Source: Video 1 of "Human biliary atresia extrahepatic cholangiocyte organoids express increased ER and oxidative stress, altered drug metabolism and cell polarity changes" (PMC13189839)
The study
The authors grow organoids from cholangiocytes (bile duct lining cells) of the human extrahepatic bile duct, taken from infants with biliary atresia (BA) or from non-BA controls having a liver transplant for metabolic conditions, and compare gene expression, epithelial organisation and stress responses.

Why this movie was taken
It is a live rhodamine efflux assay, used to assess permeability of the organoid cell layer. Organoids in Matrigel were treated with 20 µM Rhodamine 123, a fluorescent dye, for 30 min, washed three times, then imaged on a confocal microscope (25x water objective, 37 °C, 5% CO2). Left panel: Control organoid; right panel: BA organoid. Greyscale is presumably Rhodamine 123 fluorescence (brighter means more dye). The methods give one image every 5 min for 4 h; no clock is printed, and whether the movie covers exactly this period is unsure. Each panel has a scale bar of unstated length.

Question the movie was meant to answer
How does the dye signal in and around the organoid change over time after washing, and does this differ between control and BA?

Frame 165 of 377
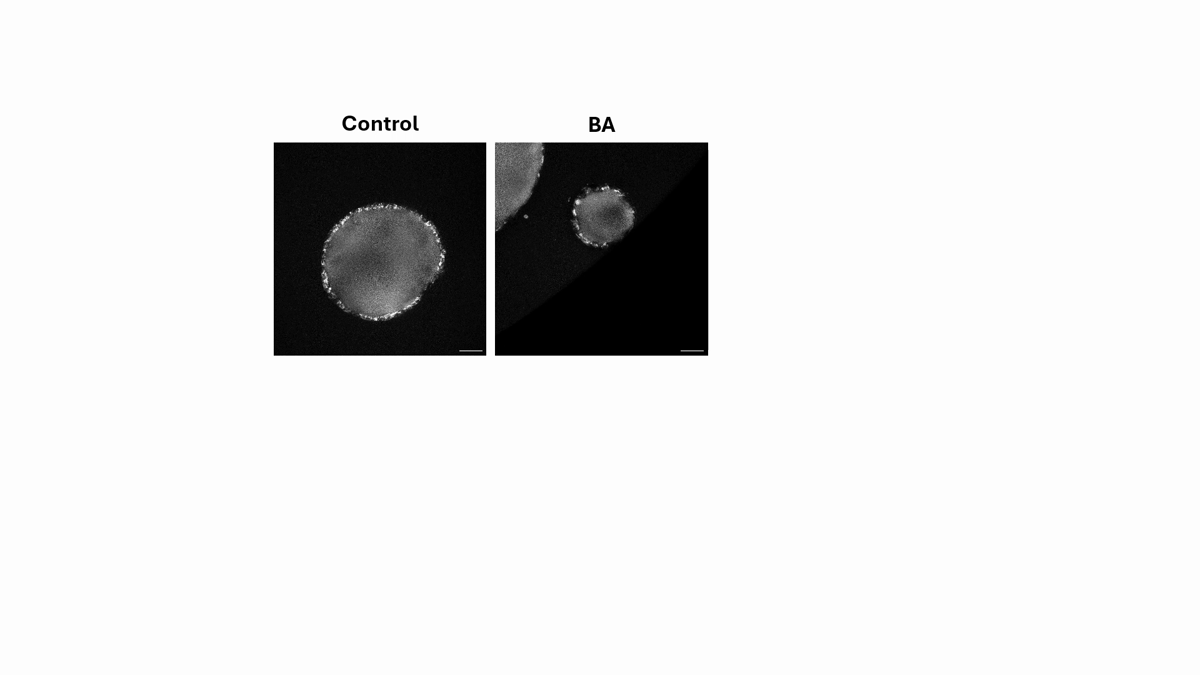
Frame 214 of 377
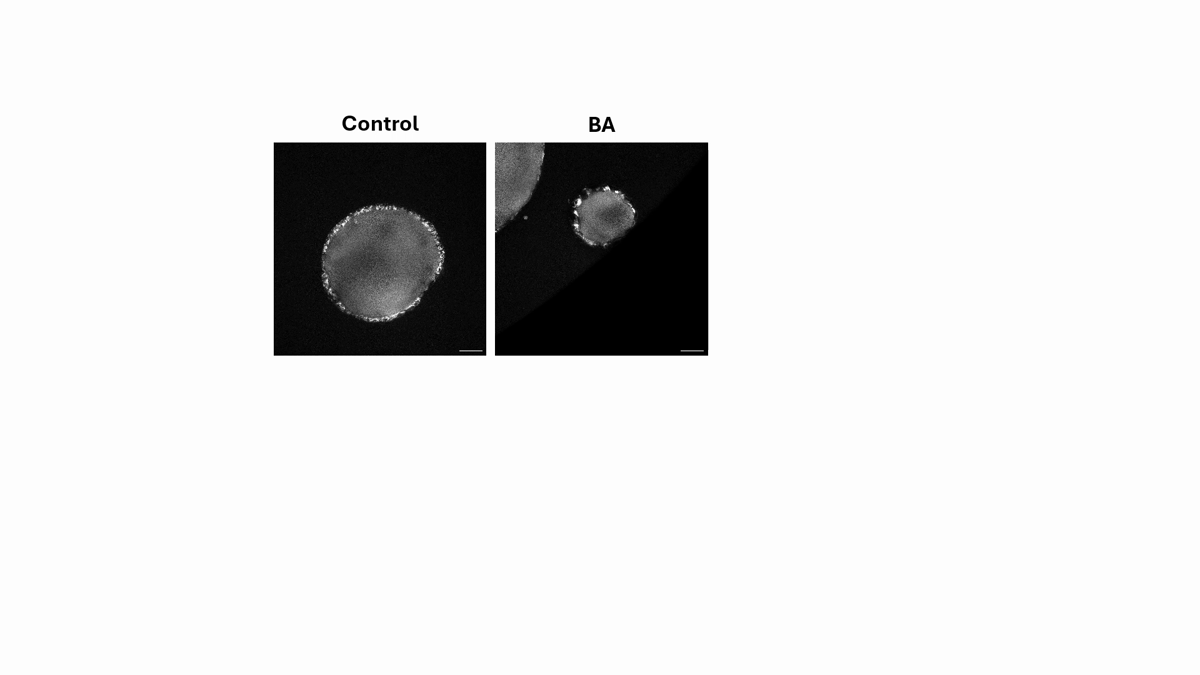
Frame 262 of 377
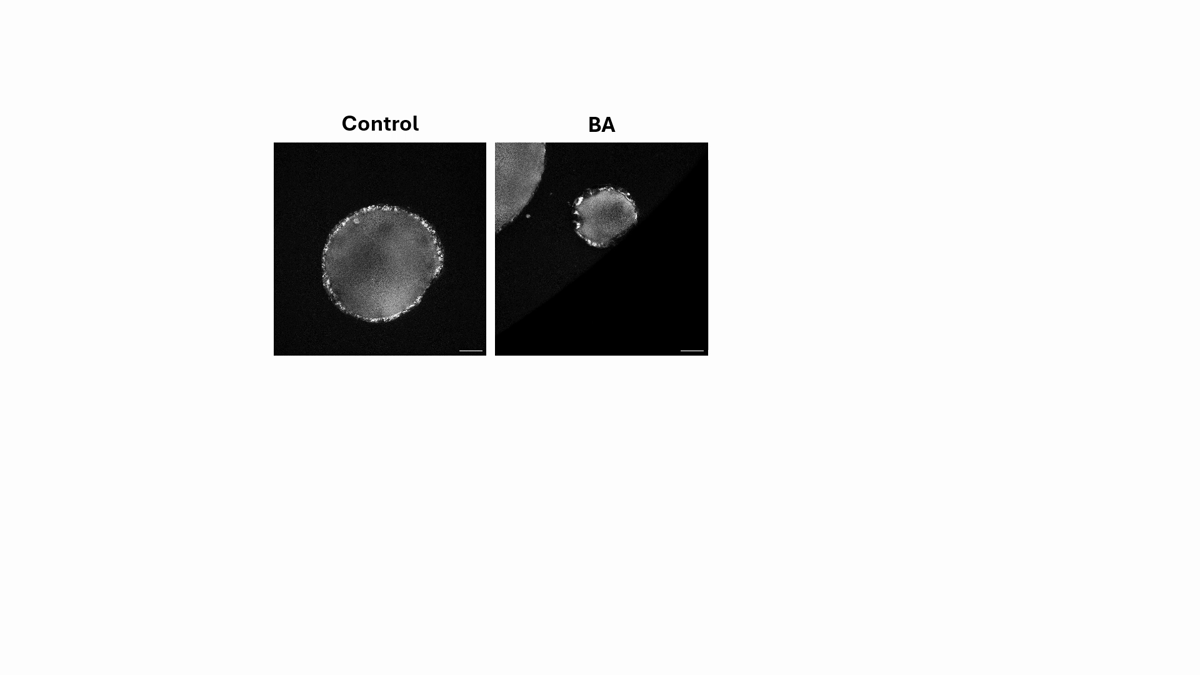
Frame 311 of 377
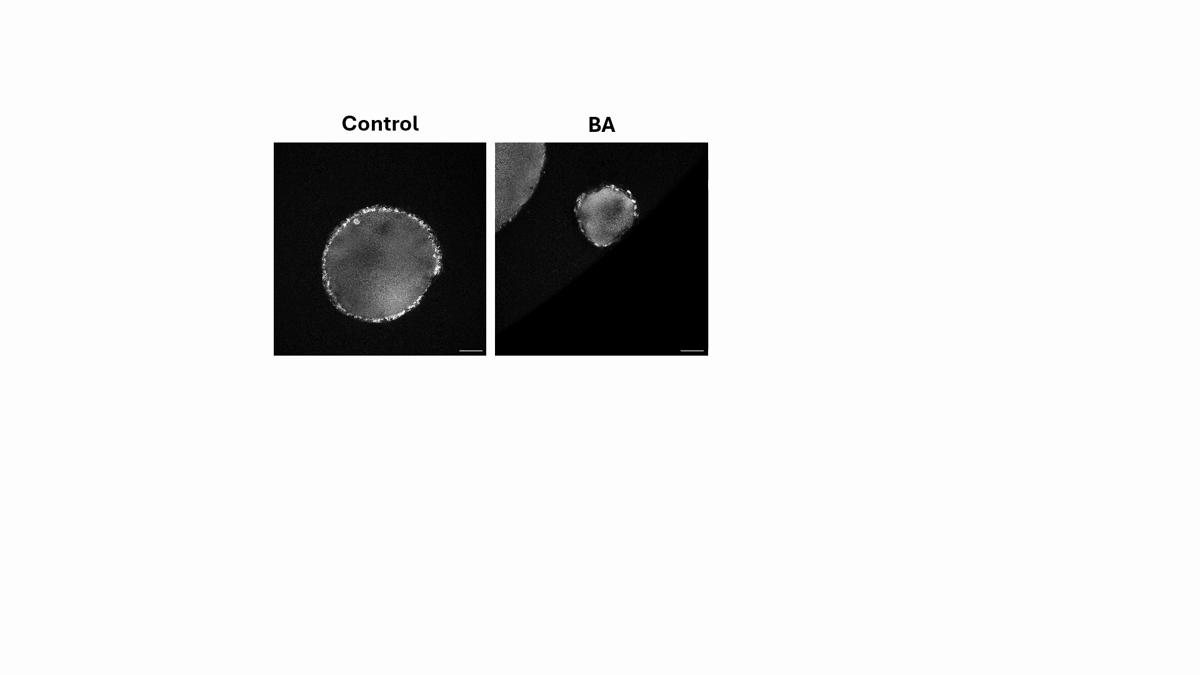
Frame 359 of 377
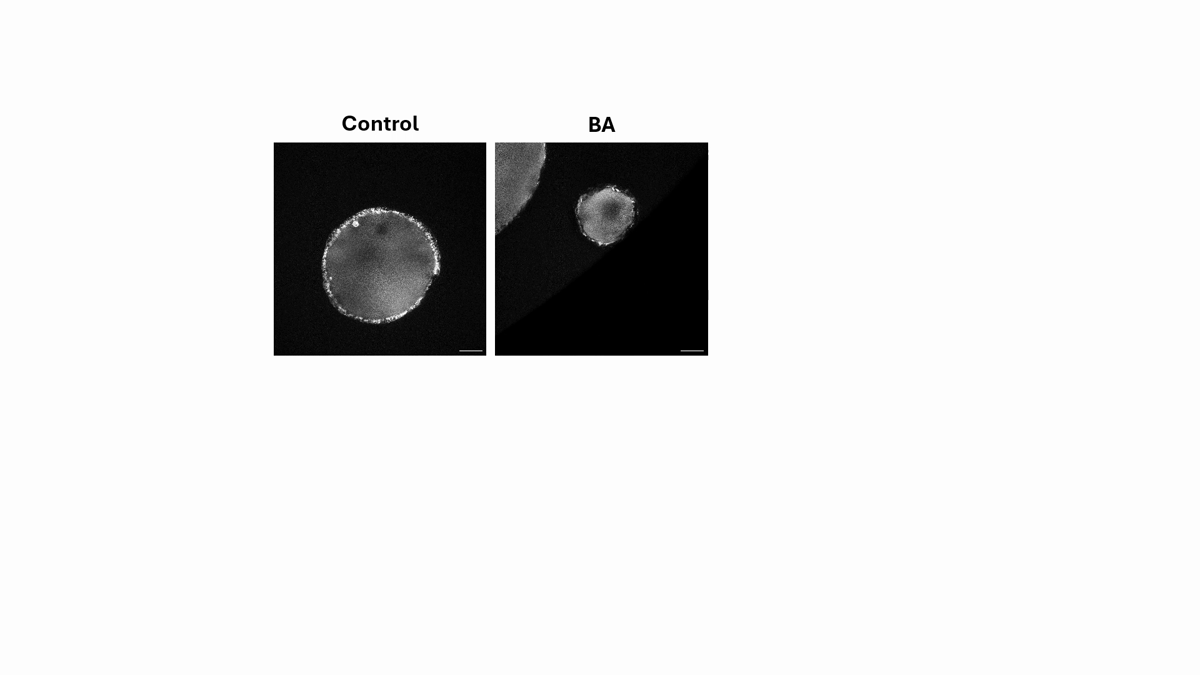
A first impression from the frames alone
The lumen brightens again after collapse without re-inflating, while coarse wall puncta later weaken. Seen: luminal dimming stops and the signal rises by nearly a third by the end at almost constant size. Wall puncta first coarsen, then become finer and dimmer on the side away from the neighbour. Knowledge: Rhodamine 123 is an MDR1 substrate, and mitochondria hold it. Inference: cholangiocytes may release stored dye and pump it back into a resealed, still polarised lumen, which would make the collapsed organoid a functional epithelium rather than a dead remnant. Alternatives are water resorption that concentrates the remaining dye, dye bound to luminal material, or a different optical slice.

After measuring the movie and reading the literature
Collapsed bile-duct organoid's cavity slowly brightens again
In one diseased bile-duct organoid that suddenly collapsed and lost most of its dye, the shrunken cavity stopped fading and became about 30% brighter by the end of the movie, but one optical slice cannot tell whether cells moved dye back in or the tissue merely changed shape.

The decisive tests are absent. Nothing here measures the organoid in depth, blocks the dye pump, or checks with an outside tracer whether the sac closed. What follows concerns one collapsed organoid, in one movie, with two intact organoids for comparison.

Cholangiocyte organoids are closed sacs that can move rhodamine 123 into their cavity. The paper uses dye loss as a leak test and reports more leakage in biliary atresia. In the movie, the small BA organoid holds its dye for about 16 images, then loses a fifth of its section area in one step and ends at little more than half. The larger BA neighbour does not collapse: its lumen falls from 115 to 87, against 111 to 82 in the control. So only 1 of 2 BA organoids shows the marked loss. Sudden collapse is known in other epithelial organoids, especially small ones.

The re-brightening is present. Luminal dimming ends near frame 150 and core intensity climbs from 74 to 95, +28%, at three core depths and across core percentiles. Control lumen and medium levels fall, so it is not a gain change. It exceeds every size-matched window in the intact organoids, but narrowly: 34% against a worst control window of 25%, with a 95th percentile of 17%. The sac does not re-inflate; its area ends 9% smaller. Wall puncta coarsen, then weaken, but mainly on the half facing the neighbour (-62% against -19%), opposite to the first reader.

The proposed cause fares less well. If wall stores fed the lumen, puncta should dim as the lumen brightens. Both rise together first, and oppose only later; their step-by-step changes show no inverse relation. Shrinkage predicts about 14% of the 32% corrected rise if isotropic. The rise is patchy (x0.88 to x1.65), the wall refolds, and a nearby speck disappears, so a changed section is as likely as a real gain. Against it, the neighbour's edge and rim sharpness stay nearly steady.

I give about 40% each to a real gain of luminal dye and to changed geometry. Verapamil-sensitive transport in this organoid type and dye uptake by BA-derived cultures make a gain plausible, not shown.

The supplementary figure shows only start and 4 h. I found no mention of collapse, plateau or rise. New is only the rise after collapse in this organoid. The useful point is narrow: in this pair of panels, the endpoint difference includes a sudden collapse, so it cannot by itself be read as steady permeability. Z-stacks, verapamil after the plateau and dextran would decide.

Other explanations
1) Changed section or shape, including shadow movement (about 40%). For: patches x0.88-1.65; wall folds coarsen then smooth; high-frequency wall signal rises 474 to 735 then falls to 510; an extraluminal speck is clear about f129-274 and gone by f311, through z motion or dye loss; control windows alone reach +25%. Against: neighbour edge stays within 59-63 px and its rim sharpness within about 187-223; all core percentiles rise.
2) Concentration by water loss or shrinkage (about 12%). For: area -9% predicts +14% if isotropic, and unseen flattening could add more. Against: little area change during the first 19%.
3) Dye bound to luminal material or released by dying cells (about 8%). Rise looks diffuse; not excluded.
4) General gain or medium dye: excluded as the cause; control and medium levels fall.

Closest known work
Nearest: PMC7736890 (passages opened): human extrahepatic cholangiocyte organoids move rhodamine 123 into the lumen, blocked by verapamil. Same organoid type, dye and direction; differs: no collapse, imaged 30 min after washing.
PMC7903752 (passages opened): pancreas and cholangiocarcinoma organoid study; organoids inflate, suddenly collapse, expand again; small ones more prone. Same collapse; no dye refilling.
PMC10935784 (passages opened): rhodamine 123 lumen leakage in cholangiocyte organoids after chlorpromazine; control signal falls, attributed to light.
PMC11196525 (passages opened): BA-derived 3D cholangiocyte cultures take up rhodamine 123, with a verapamil control; no collapse.
PMC9420851 (passages opened): live MDR1-dependent rhodamine 123 transport in kidney organoid tubules.
PMC7200694 (passages opened): related biliatresone model; no rhodamine 123 assay found with the words searched.
Left as new: only that luminal signal rises again after a collapse without re-inflation, in one organoid.

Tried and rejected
Duplicate images as cause: 62 distinct images all differ. Gain change: control and medium fall. Saturation: at most 0.03 of pixels, early only. First neighbour tracker failed by catching the collapsed organoid, replaced; speck values before about f129 and after f292 are noise. My first noise floor (1-16%, 'about twice the floor') was too lenient: it used 8 hand-placed control patches; size-matched windows reach 25%. Wall stores as main source: timing does not fit. 'Side away from the neighbour': reversed. Volume totals from area^1.5 (+17% end, +21% peak) assume isotropic shape and prove nothing about z.

